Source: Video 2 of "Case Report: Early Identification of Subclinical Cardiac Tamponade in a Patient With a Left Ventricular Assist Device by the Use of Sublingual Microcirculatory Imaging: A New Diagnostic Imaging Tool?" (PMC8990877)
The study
The authors follow one patient, a 39-year-old man with severe heart failure who received a continuous-flow left ventricular assist device (HeartMate II). They film the small blood vessels under his tongue at several times before and after surgery, to test whether this bedside imaging can help monitor the circulation.

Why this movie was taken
It is the recording from the day after implantation, one of four time points (the others are the day before implantation, day 10 after it, and before discharge). It was made with a hand-held Cytocam incident dark-field (IDF) microscope. There is no dye or label; in this type of image red blood cells look dark on a paler tissue background, so vessels are seen through the cells they contain. Single greyscale panel, 720 by 572 pixels, 163 frames. Frame interval and scale are not given. The caption mentions red arrows, but none are visible in the first and last frames. Those two frames show different vessel layouts; whether the probe moved or the view was changed is not stated.

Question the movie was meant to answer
How do red blood cells move through the sublingual vessels the day after implantation, is movement similar across the field, and how many capillaries are filled?

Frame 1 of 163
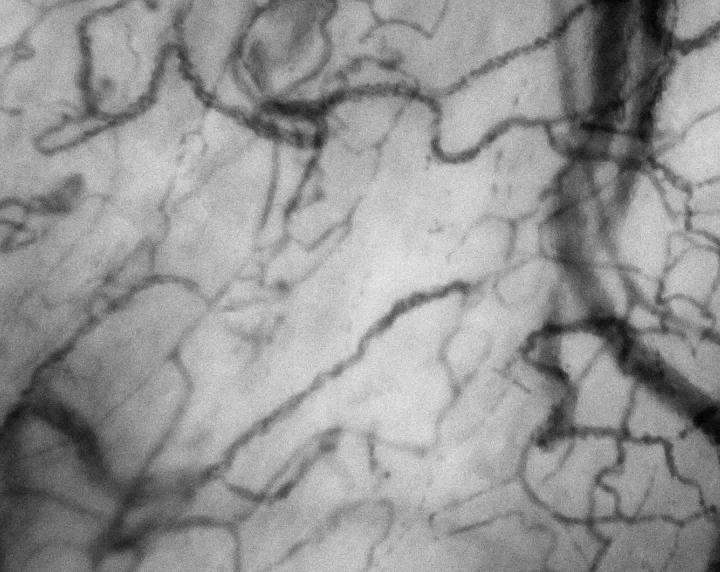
The sublingual mucosa is fed by arterioles that branch into capillaries, often barely wider than a red cell, where oxygen leaves haemoglobin; venules then collect the blood. Haemoglobin absorbs the illuminating light, so a vessel shows only where red cells fill it, and a capillary carrying plasma alone would be invisible. Normally the heart's pulse, arteriolar tone and local resistance set how red cells are shared among the branches. Here a continuous-flow pump has just taken over much of the left ventricle's work, typically raising mean flow while flattening the pulse. The recording tests whether that output reaches the capillaries, and how evenly.

In this frame the bed holds blood but is unevenly filled. Broad vessels, probably venules lying partly below the focal plane, carry dense red-cell columns, and winding mid-sized microvessels are well filled, their grainy outlines suggesting packed or clumped cells. Next to the large trunk, a fine capillary mesh is continuously filled in places, whereas the central tissue has few visible capillaries, some reduced to faint segments or short rows of separate dots, probably single red cells with plasma gaps. Those sparse paths could be underperfused, naturally widely spaced or out of focus. Speed and direction cannot be judged from one still.

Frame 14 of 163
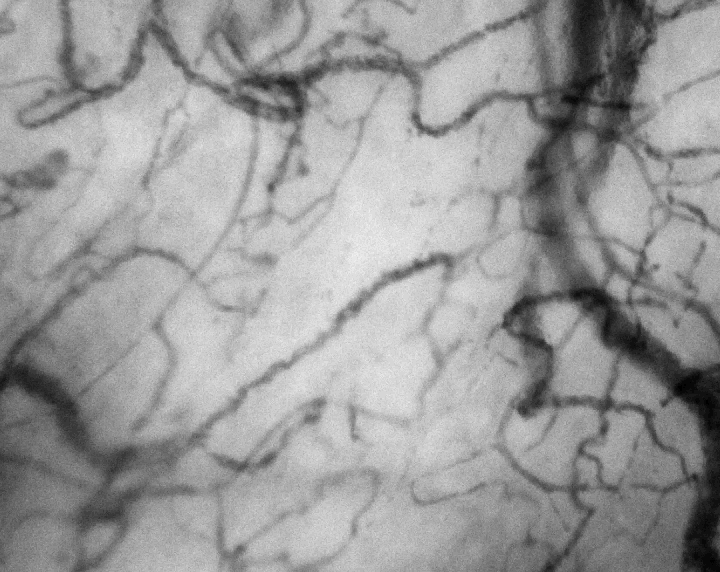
Red cells are moving through this bed in uneven trains, so which capillaries can be seen changes within a few frames while the vessel layout stays the same (the field has only drifted slightly). The fine capillary that descends from the crowded vessel cluster began as a broken streak and now carries a nearly continuous column to the junction below. It was therefore an open path holding few cells, not missing tissue supply.

Meanwhile, parts of the mesh beside the large trunk have broken into short rods and dots, probably cell groups separated by plasma. My first note's "continuously filled" mesh was thus only momentary. Small gaps also appear in the column of the winding vessel near its bend, whereas the large venules stay densely filled.

Red cells probably split unequally at branch points, leaving some capillaries briefly rich in plasma. Slight focus shifts could exaggerate the faintest changes, and cells cannot be followed reliably enough to give speed or direction.

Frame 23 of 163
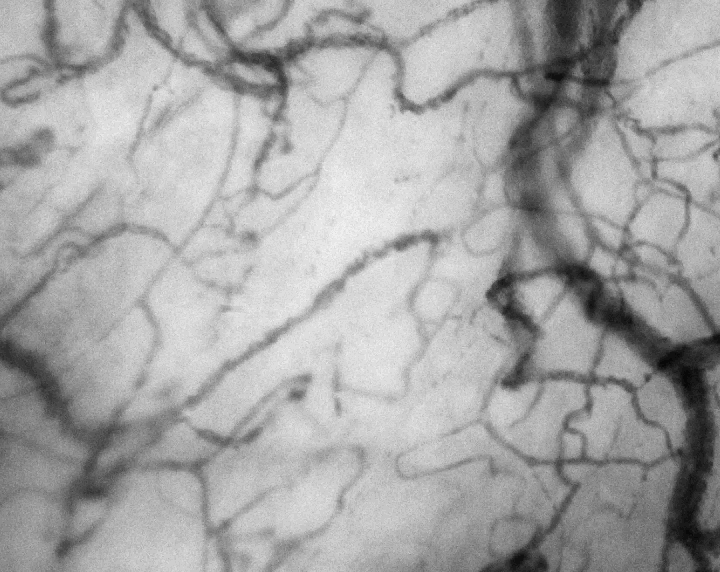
The capillaries beside the large trunk have refilled with red cells: the mesh that had broken into rods and dots now carries nearly unbroken columns, including a complete rounded loop. Its gaps were passing stretches of plasma in open vessels. Three of them can be followed: each moves over two or three consecutive frames along the loop's outer limb, by similar steps, toward the side where the mesh joins the trunk's upper end. Red cells here probably drain toward the trunk, as expected if it is a venule. Without time or scale the steps cannot be turned into a speed.

The hairpin capillary below the centre and two small loops near the bend of the long vessel also show more complete outlines, though a small focus change could add to this. Filling is not synchronous, because the short upright capillary in the central tissue has gone from a solid rod to broken fragments. Red cells are probably still being shared unequally at upstream branches, while the venules remain densely filled.

One correction: a small group of dots in the sparse central tissue keeps its place relative to nearby vessels, so these are not flowing cells as I suggested; they may be stalled red cells or fixed tissue features.

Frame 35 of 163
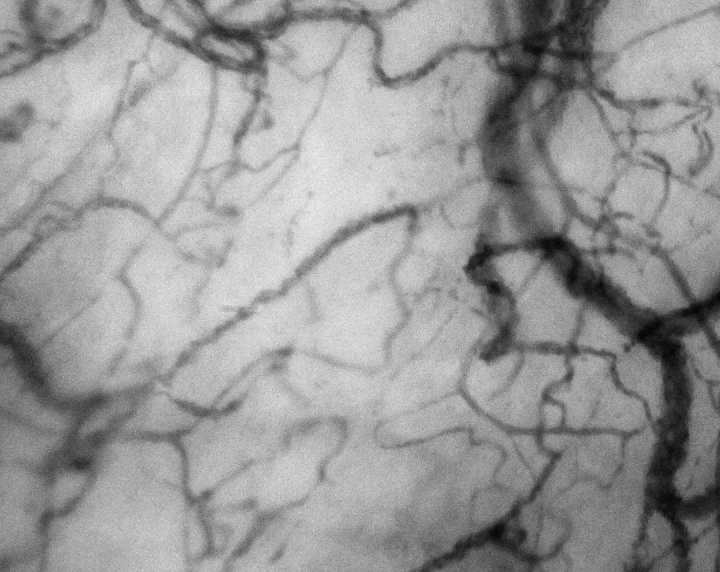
Red cells keep passing through the capillaries as separate trains, and supply still shifts from one path to another. In the capillary curving down into the mesh below the tortuous vessel, the column breaks briefly midway through this interval, then closes again. A plasma gap passing through an open capillary fits this better than a blockage. The rounded loop beside the large trunk also loses part of its lower limb, then regains it.

Elsewhere the balance reverses: the two small loops near the bend of the long vessel have faded, and the short upright capillary is reduced to a faint streak, while the neighbouring cross-path now reaches the paired vessel tips as a nearly continuous line. Unequal splitting of cells at branch points probably still explains this, although slight defocus could hide the faintest loops.

The long vessel's column also thins and gaps in its lower half, so uneven filling is not limited to the finest branches. The large trunks stay densely filled.

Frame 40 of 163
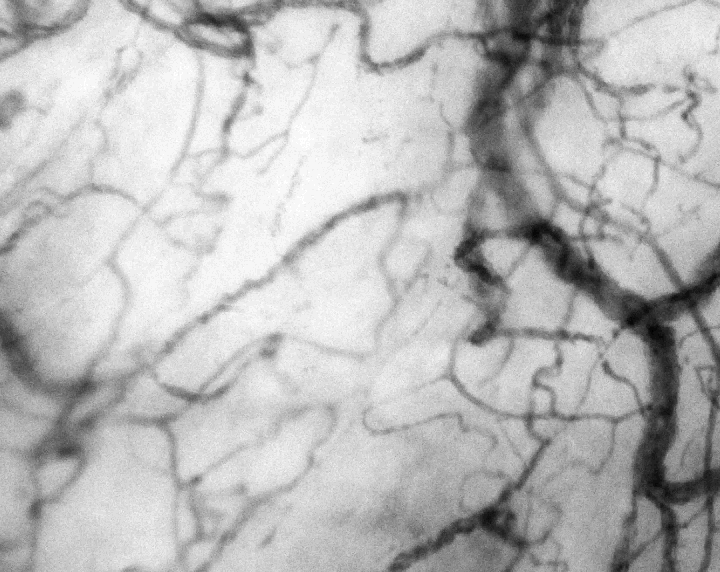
Short plasma gaps keep breaking up the red-cell columns, and they open and close within one or two frames, so these capillaries are flowing rather than blocked. In the mesh beside the large trunk, the lower cross-capillary briefly pales along its curved end, then shows a clean gap nearer the trunk one frame later, and refills at once. By the end, two frames after that, the connection above it has broken at its corner, with dense cells on either side. The order suggests one gap carried along the lower path to the fork beside the trunk and then back up the upper path, although separate gaps remain possible. The brighter field could hide faint vessels, but not cut so local a gap.

The tortuous vessel joining this mesh also carries a paler stretch, so cell density varies upstream or downstream of the capillaries too. In the sparse central tissue, the short upright capillary returns as a longer row of dots, probably single-file red cells, and the long vessel's lower half has refilled. The trunks stay packed.

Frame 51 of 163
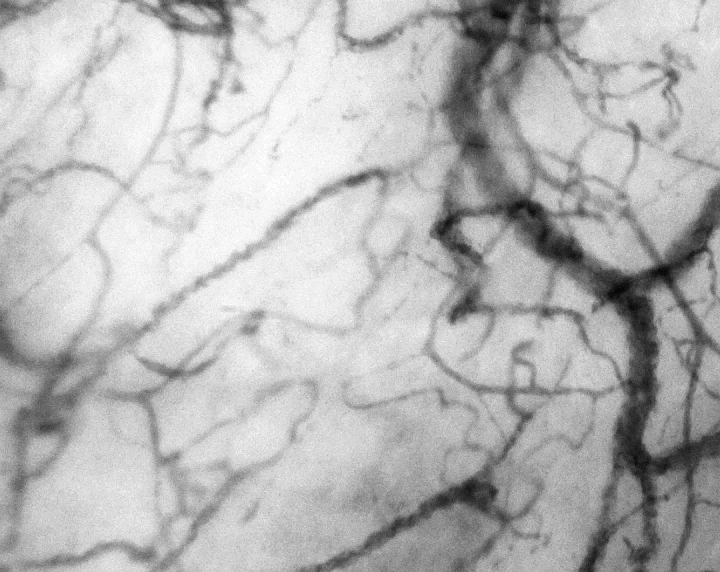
Red cells still reach this mesh intermittently, and gaps in the upper cross-capillary beside the large trunk now show a direction. At the start its broken corner refills while the stretch farther from the trunk turns pale. Late in the interval the corner breaks again, and one frame later the corner is whole and the gap lies farther from the trunk. Two gaps stepping the same way suggest flow from the trunk end toward the tortuous vessel, so the corner is probably a point that travelling gaps pass rather than a place where plasma enters. Separate gaps could still imitate this.

The lower cross-capillary also becomes patchy late in the interval and refills, while the small coiled capillary between the two loses its upper link. The feeder toward the lower venule thins too. In the sparse central tissue, the upright row of dots shrinks to a short fragment. Filling thus remains unsynchronised between neighbours, while the trunks stay packed.

One correction: the tortuous vessel's paler stretch keeps its place throughout, so it probably lies deeper or out of focus rather than carrying fewer cells.

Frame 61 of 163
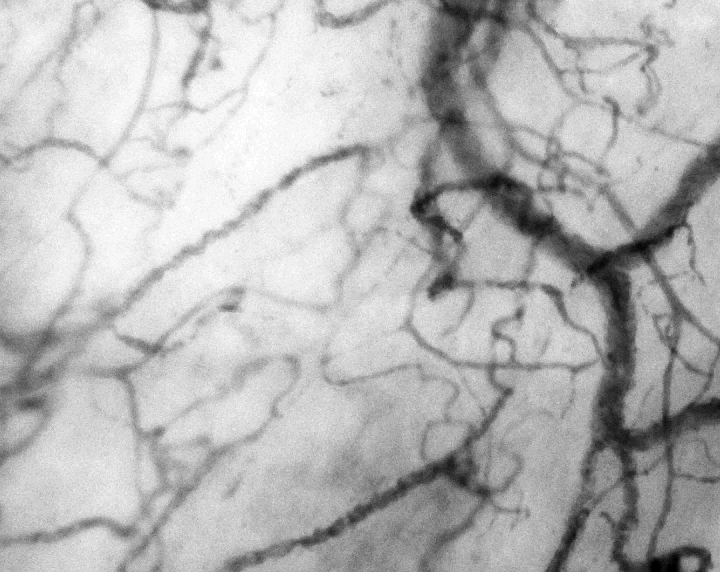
Red cells now take alternating routes at the small fork where the lower cross-capillary meets the large trunk. Midway through the interval, two plasma gaps cut this capillary, one at its far curved end and one just short of the fork, while the descending side branch and short link to the trunk stay filled. The capillary then refills, far end first, with the second gap narrowing and closing soon after. Meanwhile the side branch loses its cells, leaving only a stub and a faint dot by the end.

The upper cross-capillary breaks near the trunk two frames after the double gap, and the break again shifts away from the trunk, then a dense plug sits at its corner with a thin column beyond. Cells reaching the fork from the lower path may therefore turn up the upper one, as well as using the link to the trunk; which share goes where cannot be seen.

The coiled capillary regains its upper link early and keeps it. In the central tissue, the cross-path to the paired vessel tips fragments and reforms. Supply thus remains intermittent and uneven between neighbours, while the trunks stay packed.

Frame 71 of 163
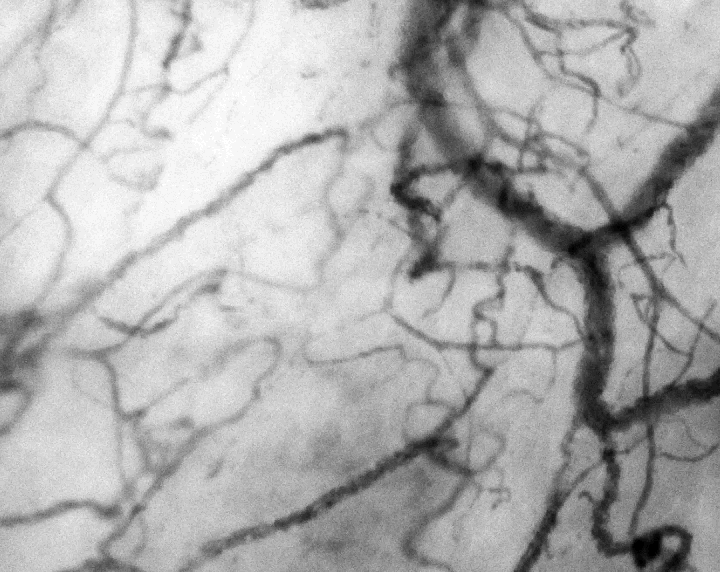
Red cells still pass through the mesh beside the large trunk in short trains, and its side branch, nearly empty at the last note, has reopened. Late in the interval it carries a thin column again, reaching toward the arched capillary below, so it had been temporarily short of cells rather than lost.

One gap now seems to make the whole circuit. The lower cross-capillary pales at its far curved end, opens a gap between the coiled capillary and the fork one frame later, then the short connection at the fork pales, the corner of the upper cross-capillary breaks, and finally a paler stretch lies beyond that corner, away from the trunk. This repeats an order seen earlier, so red cells probably run along the lower path to the fork and return along the upper one toward the tortuous vessel. A second gap nearer the coil appears in the middle of this sequence and breaks the pattern, so identity between frames stays inferred.

The lower cross-capillary and side branch are now filled together, so their alternation is not strict. The large trunk stays densely filled; flow speed remains unmeasured.

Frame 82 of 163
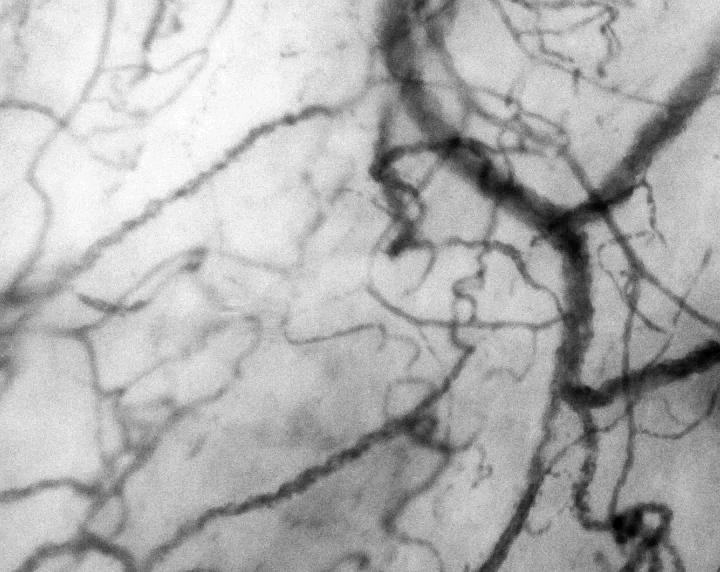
Red-cell supply now lapses on the far side of the large trunk as well, so intermittent filling is not peculiar to the mesh studied so far. There, the oblique capillary that met the small triangular loop's branch loses its visible cells late in the interval, and the neighbouring descending capillary breaks at the same time. By the end the descending path is whole, while the oblique one has an upper segment again but no clear join with the branch. Plasma gaps in open vessels fit this rapid recovery better than blockage; the shared timing hints at a common upstream split, but one episode cannot show that.

In the mesh itself, the upper cross-capillary closes its gap early and later only thins near its corner for single frames, so fewer and weaker gaps are passing and they keep no steady rhythm. The fine capillary descending from the long upper vessel's tip has faded, probably from fewer cells, though focus may contribute. The trunks remain packed.

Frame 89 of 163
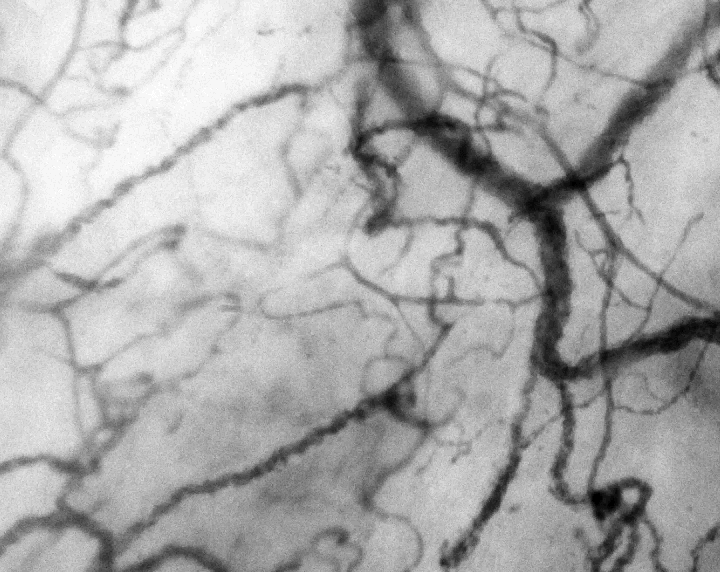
Red cells have returned to the far side of the large trunk, in pieces that can be followed. The oblique capillary meets the triangular loop's branch early, parts from it, rejoins and parts once more just beyond the junction before ending joined. Meanwhile short cell segments in the oblique path lie farther from the junction in each successive frame early on, and the column is nearly continuous afterwards. That suggests flow away from the junction, though cell identity between frames is inferred. The earlier lapse was thus a passing shortage of cells in an open path.

The small arch just above that loop goes the other way. It is visible until the last frame, when its top vanishes. In the mesh, the coiled capillary loses the link to its inner limb, leaving a short isolated plug, while a narrow gap opens in the lower cross-capillary between coil and fork. Neighbours still fill out of step.

In the sparse central tissue, the hairpin capillary shrinks to a short fragment early, then refills with both limbs visible, so even here some paths are perfused intermittently. The feeder to the lower venule looks paler and grainier, perhaps from looser packing or focus, while the large trunk stays dense.

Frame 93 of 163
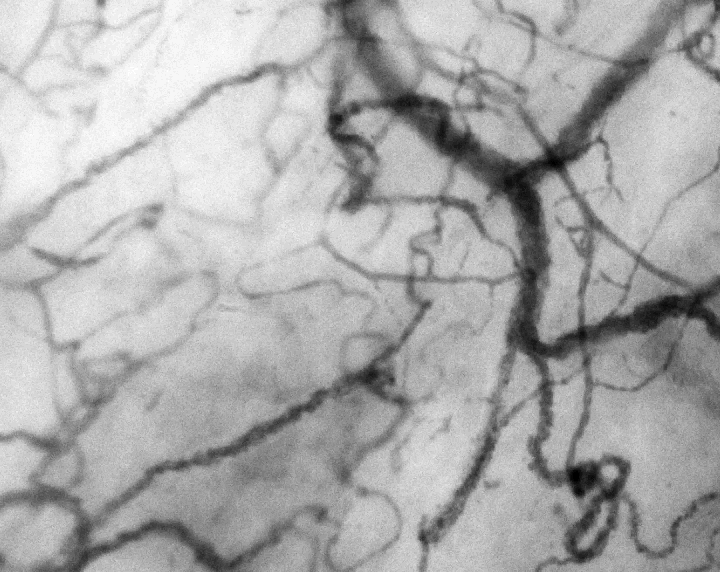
Red cells keep reaching the far side of the large trunk in short trains. The small arch above the triangular loop, whose top had just vanished, refills one frame later as a complete curve, thins at its top, then breaks in its left limb by the end. The oblique capillary gains a fine column beyond its former blunt tip, so that tip was probably the edge of a cell train in an open vessel. Meanwhile its branch to the triangular loop stays joined until the last frame, then opens a gap, while a narrow gap in the descending capillary closes. Nearby paths still fill out of step.

In the mesh, the lower cross-capillary closes its gap and the side branch refills beneath the fork, again both filled together. The hairpin capillary breaks up, then regains both limbs. The trunks stay dense.

A small dash beside the hairpin holds its place in the view while the tissue drifts past it, so it is an optical mark, not a stalled cell. The paired vessel tips, by contrast, travel with the tissue and are a real vessel.

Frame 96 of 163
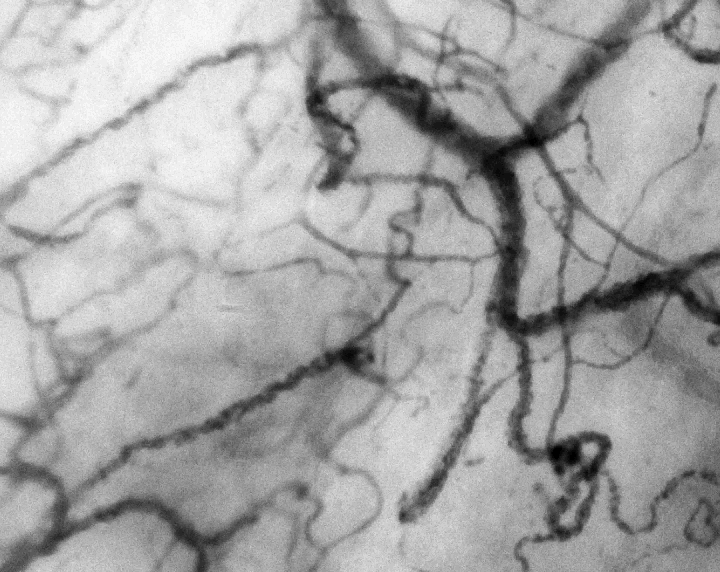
Red cells keep entering the far-side capillaries in trains, and one train again hints at flow direction there. The branch from the triangular loop rejoins the oblique capillary after one frame and stays joined. The dense column in the oblique path first ends bluntly, then reaches farther from that junction one frame later, with a gap ahead of it, and by the end is nearly continuous. Flow away from the junction fits this advancing front, but separate trains could imitate it.

In the mesh, the side branch breaks just below the fork and then refills toward the arched capillary, while the lower cross-capillary stays whole. The central loop moves the other way: its rounded end fades in the last frame while its lower limb persists. The thin continuation from the tip of the vessel beside the large trunk also fades.

The coiled vessel's lower loop becomes beaded, probably from looser cell packing, although sharper focus may contribute. The large trunk stays dense.

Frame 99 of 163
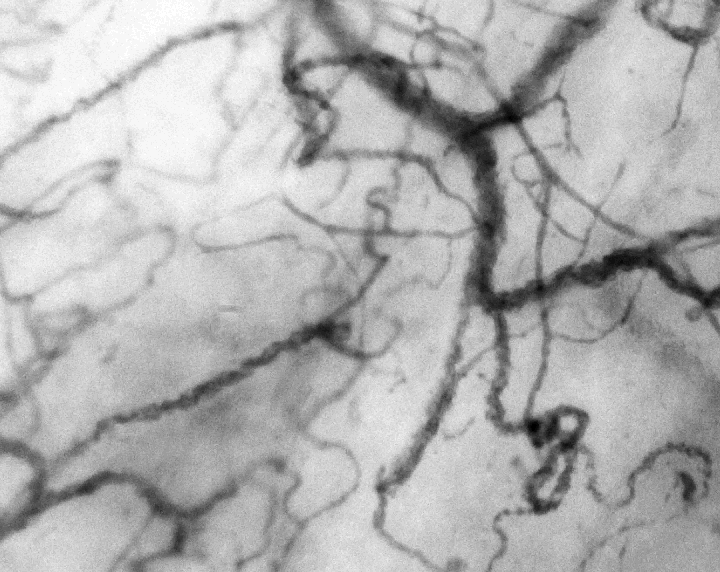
Red-cell supply lapses together in several capillaries on the far side of the large trunk, then returns one frame later. Two frames in, the small arch above the triangular loop loses its top, the branch from that loop opens a gap, the descending capillary breaks into beads, and the straight diagonal capillary beside them thins on either side of a dense plug. By the end all four are refilled. Because the diagonal joins the same loop, this second shared lapse strengthens the case for a common upstream supply passing on cell-poor plasma. As the branch refills, a gap appears farther along the oblique capillary; flow away from the junction fits, but a separate gap could look the same.

Beside the trunk, the fine continuation from the vessel's tip reappears as a detached segment, joins the tip and darkens into a continuous column, so the tip is not a dead end. The central loop's rounded end also returns. Conversely, the beaded path joined to the coiled vessel thins out, probably carrying fewer cells. The trunks remain dense.

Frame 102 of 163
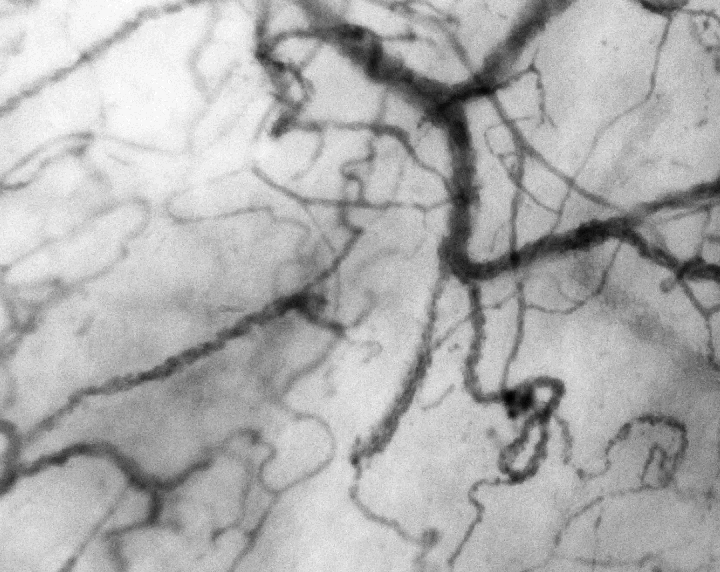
Red cells give further evidence of flow direction on the far side of the large trunk. In the oblique capillary, a plasma gap separates the column rising from the triangular loop's branch from cells farther along. One frame later both edges of the gap have shifted away from that junction, and then the path is continuous to the end. Two edges moving together suggest one gap carried onward, so this capillary probably carries blood away from the junction, as I suggested; separate gaps remain possible between frames.

The straight diagonal capillary beside it briefly ends bluntly short of the venule, then reconnects, first as a pale column. The small arch fragments and refills. The dense coiled vessel also opens a momentary gap in its upper loop, so uneven packing extends beyond the thinnest capillaries.

Beside the trunk, the upper cross-capillary breaks again at its corner and closes, whereas the side branch and arched capillary end with few visible cells. The large trunk stays packed.

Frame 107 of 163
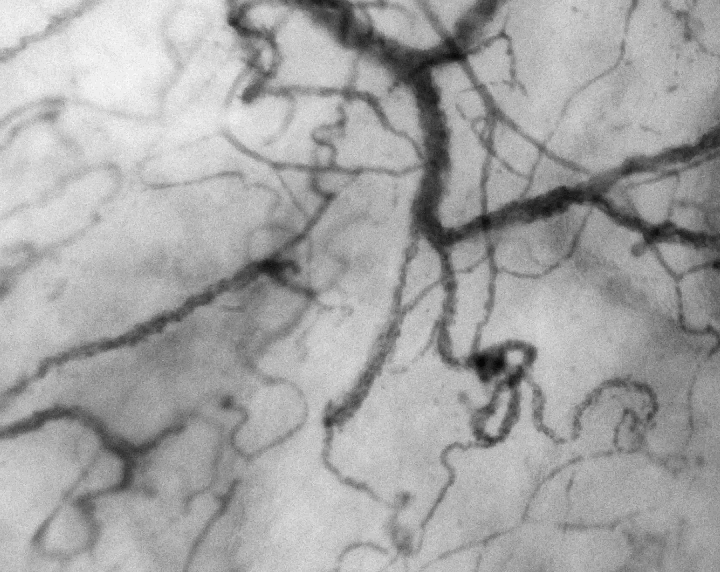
Red cells still arrive in trains, but this time a lapse stays in one branch. On the far side of the large trunk, the descending capillary opens a clean plasma gap just below the triangular loop and refills by the next frame, while the oblique capillary beside it stays mostly filled. A common upstream split cannot be the only source of gaps; cells are probably also divided unequally at the loop itself.

In the sparse central tissue, the hairpin capillary shrinks to a short fragment midway, then regains its lower limb and rounded end, so it remains open. The beaded path joined to the coiled vessel, thin earlier, now carries a denser column, and a fine curved side path beside the descending vessels changes from fragments to a near-continuous line. Sharper focus could contribute there.

The trunk stays dense, although pale lengthwise streaks appear briefly near its junction, possibly unmixed streams of differing cell density. The newly visible vessels along the near edge come from tissue drift, not recruitment.

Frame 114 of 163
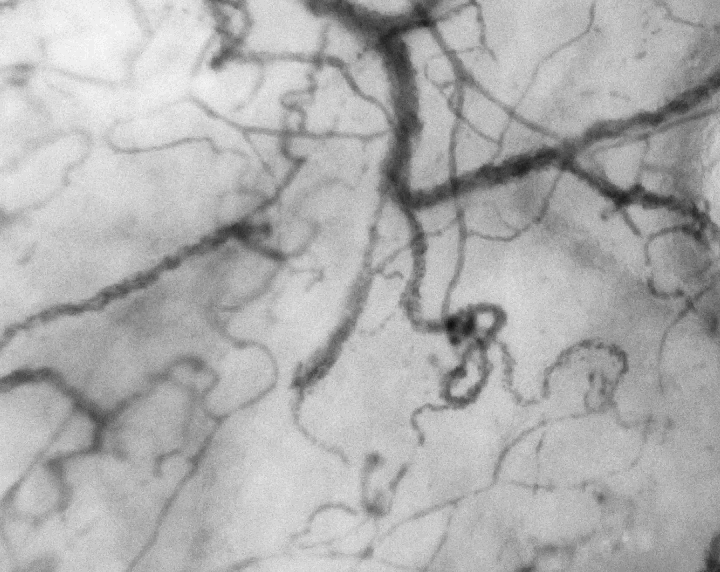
Red cells still travel in trains. In the thin capillary below the lower loop of the coiled vessel, a cell-poor stretch shortens frame by frame toward the coil, until only a gap close to it is left. In the last frame cells fill that stretch and a new gap lies farther out. The steady shift toward the coil fits blood entering it; the final jump could be read as outward flow, but is more simply the next gap arriving.

On the far side of the large trunk, the triangular loop's branch briefly ends bluntly while the descending capillary opens a gap just above the coil. Both refill next frame. The oblique column also breaks up, then reaches its distant bend by the end, consistent with flow away from the junction.

The fine continuation from the vessel tip beside the trunk detaches and rejoins, while the curved side path there shrinks to a hooked stub and fragments. Around the hairpin, broken links become near-continuous, probably refilling, although sharper focus may help. Large trunks stay dense.

